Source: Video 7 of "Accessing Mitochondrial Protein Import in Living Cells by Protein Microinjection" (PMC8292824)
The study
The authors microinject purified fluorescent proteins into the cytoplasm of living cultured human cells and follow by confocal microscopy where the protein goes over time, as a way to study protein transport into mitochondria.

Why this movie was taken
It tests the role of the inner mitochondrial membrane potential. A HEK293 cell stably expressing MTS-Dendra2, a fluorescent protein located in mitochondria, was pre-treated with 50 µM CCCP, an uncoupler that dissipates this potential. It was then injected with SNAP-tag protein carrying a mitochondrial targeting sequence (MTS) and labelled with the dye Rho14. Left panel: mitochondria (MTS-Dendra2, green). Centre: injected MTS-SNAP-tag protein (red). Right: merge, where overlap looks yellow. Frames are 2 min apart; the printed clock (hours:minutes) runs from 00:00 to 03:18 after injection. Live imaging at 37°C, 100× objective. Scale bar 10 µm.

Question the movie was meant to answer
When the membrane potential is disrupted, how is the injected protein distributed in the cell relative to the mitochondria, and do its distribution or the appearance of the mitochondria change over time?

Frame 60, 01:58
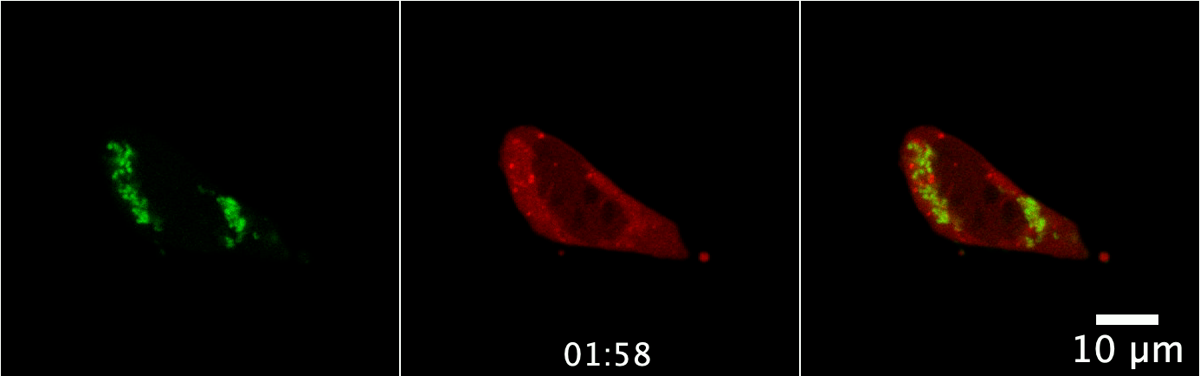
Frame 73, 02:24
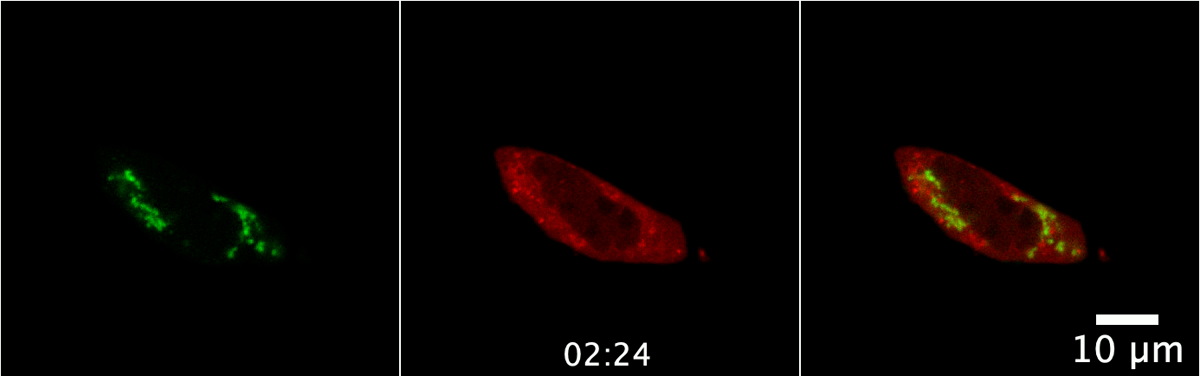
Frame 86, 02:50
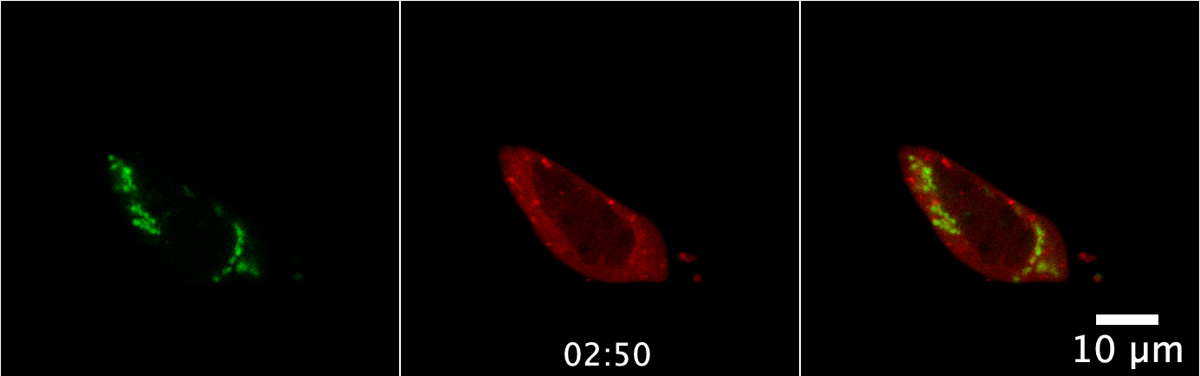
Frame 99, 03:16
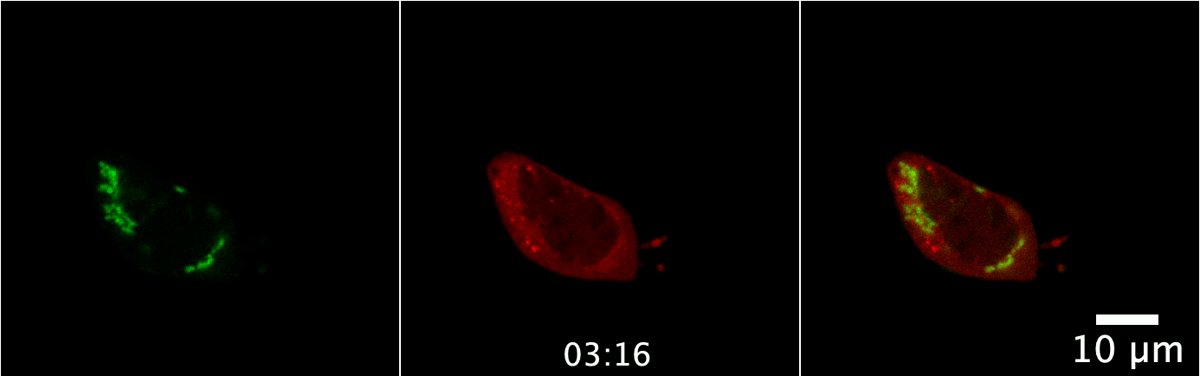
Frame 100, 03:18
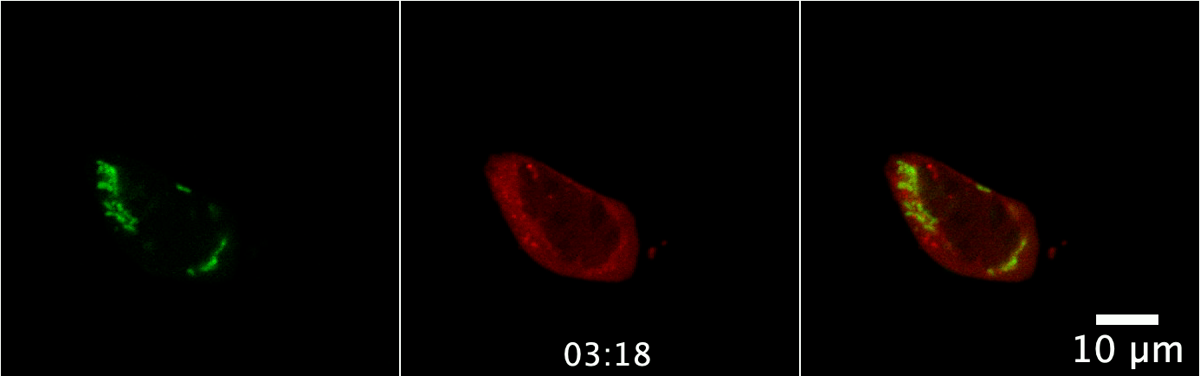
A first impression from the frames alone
A retracting, uncoupled cell appears to leave a mitochondrion behind in a tethered fragment, resembling mitocytosis. Frames: after the process retracts, SNAP-filled bodies stay beyond the blunt end. One carries a MTS-Dendra2 spot from about 02:34, seen again near 02:38, 02:50 and 03:00 and only faintly later. At 03:16 a beaded SNAP strand nearly spans the gap. An earlier mitochondria-bearing islet (00:16 to 01:04) lay beside the process. Known from other work: migrating cells can deposit damaged mitochondria in migrasomes on retraction fibres, and mild uncoupling promotes this. Inference: retraction of this cell may dispose of a depolarised mitochondrion. A passively stranded remnant of the process, or an out-of-plane branch, would look similar.

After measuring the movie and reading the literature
Retracting cell trails beads, one containing a mitochondrion
As one uncoupler-treated cell pulls in its long arm, small cytoplasm-filled beads remain beyond it and one holds a mitochondrion-like spot, but that bead later moves back towards the cell and a cell without uncoupler shows something similar, so this is more likely the remains of an arm than disposal of a damaged mitochondrion.

The tests that would decide mitocytosis (z-stack, membrane dye, migrasome marker, potential readout, several CCCP cells) cannot be run on these files. What follows rests on one cell and one green-bearing body.

The cell in Video 7 starts with a long process packed with mitochondria and withdraws it over about an hour. Small bodies filled with injected SNAP then sit beyond the blunt end. One carries a real Dendra2 spot: its green peak reaches 60 against an empty-field maximum below 1, within 0.7 µm of the red peak. A neighbouring body brighter in red is usually nearly free of green, so red leakage is unlikely. The spot is clear from 02:30. At 03:00 the green is in the near body, and the 03:16 strand belongs to the near body too, with the green body separate.

Is it left behind? After frame 78 the answer leans to no. Its gap to the cell falls from 6.9 to 3.1 µm, and the narrowing holds without hand linking (farthest body, 23 frames, p=0.014; greenest body, 15 frames, p=0.004). But the fall is uneven, and if the fainter earlier sightings are the same body, it stayed put from frame 52 to 78 while the edge withdrew, as a stranded body would. Over all 17 sightings the trend is not significant (p=0.067). It is never seen to rejoin.

Apparent separation in one section is unreliable. Early in this movie the process breaks into beads and is later seen joined, and the side islet nearly vanishes and returns. In 1 of 5 other movies, Video 9 with puromycin and no CCCP, an islet with a faint Dendra2 spot separates, its gap grows from 17 to 43 px and shrinks to 20, and it then rejoins the cell. So at least one such islet needed neither CCCP nor true detachment. Rates cannot be compared.

A review from the field reports mitocytosis at 2 µM CCCP in L929 cells and its absence at 10 µM. This cell had 50 µM, though HEK293 may differ, and partial re-elongation of the mitochondria leaves their potential unknown.

The source paper's text, supplement text and Figures 3, 4, 5 and S4 do not mention these bodies.

Conclusion: probably remnants of a retracting process, one with a trapped mitochondrion (about 75%). Tethering and cause are inferred. Passive scission about 12%, regulated disposal about 6%. A real but ordinary sighting.

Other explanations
1. Passive scission, mitochondrion lost without any quality control: about 12%. For: stationary-looking body at frames 52-78; the terminal bulb with mitochondria vanishes between frames 27 and 28 and the cell mask falls 17335 to 13993 px by frame 29. Against: later return of the body; the bulb lay at the frame edge, so its fate is unknown.
2. Mitocytosis or migrasome disposal: about 6%. For: mitochondrion-bearing body beyond a retracting edge, with uncoupler. Against: later inward motion; a similar islet without CCCP; review PMC9786993 says 2 µM CCCP induces mitocytosis but at 10 µM L929 cells neither migrate nor make migrasomes, and this cell had 50 µM. That dose argument comes from another cell line, and the authors see mitochondria re-elongate after injection, so the effective dose and potential here are unknown.
3. Uninjected Dendra2 neighbour: about 4%. Against: the body also holds injected SNAP and the signals coincide.
4. Bleed-through or autofluorescence: about 3%. Against: the brighter-red near body is usually green-negative.

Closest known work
PMC9786993 (opened, passages) is nearest: review reporting that migrating L929 cells evict damaged mitochondria in migrasomes at 2 µM CCCP (4.4 per hour), not at 10 µM. Same: uncoupler and a mitochondrion in a body outside a retracting edge. Different: 50 µM, HEK293, inward motion, no markers. PMC11473597 (opened, passages): migrasomes about 2 µm at tips or branch points; retractosomes 50-250 nm beads without contents. PMC12226421 (opened, passages): mitocytosis shown with WGA and MitoTracker, and TSPAN4 for migrasomes; absent here. PMC5674152 (search listing only): fibres break and migrasomes detach. Jiao 2021 itself was not found or read. Left as new: only one unmarked example in an injected HEK293 cell.

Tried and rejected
Bleed-through (near body usually green-negative). Duplicate frames (none). Hand-linking bias: repeated with two unlinked rules, narrowing holds. Stage drift: no fixed landmark; both cell edges and the centroid move left, so part of the body's absolute motion could be drift, and I rely on the gap only. Left-hand debris as a reference failed (frames 47-57 only). Narrowing over all 17 frames: not significant (p=0.067). Body rates across movies: not compared, since neighbours enter the counts.

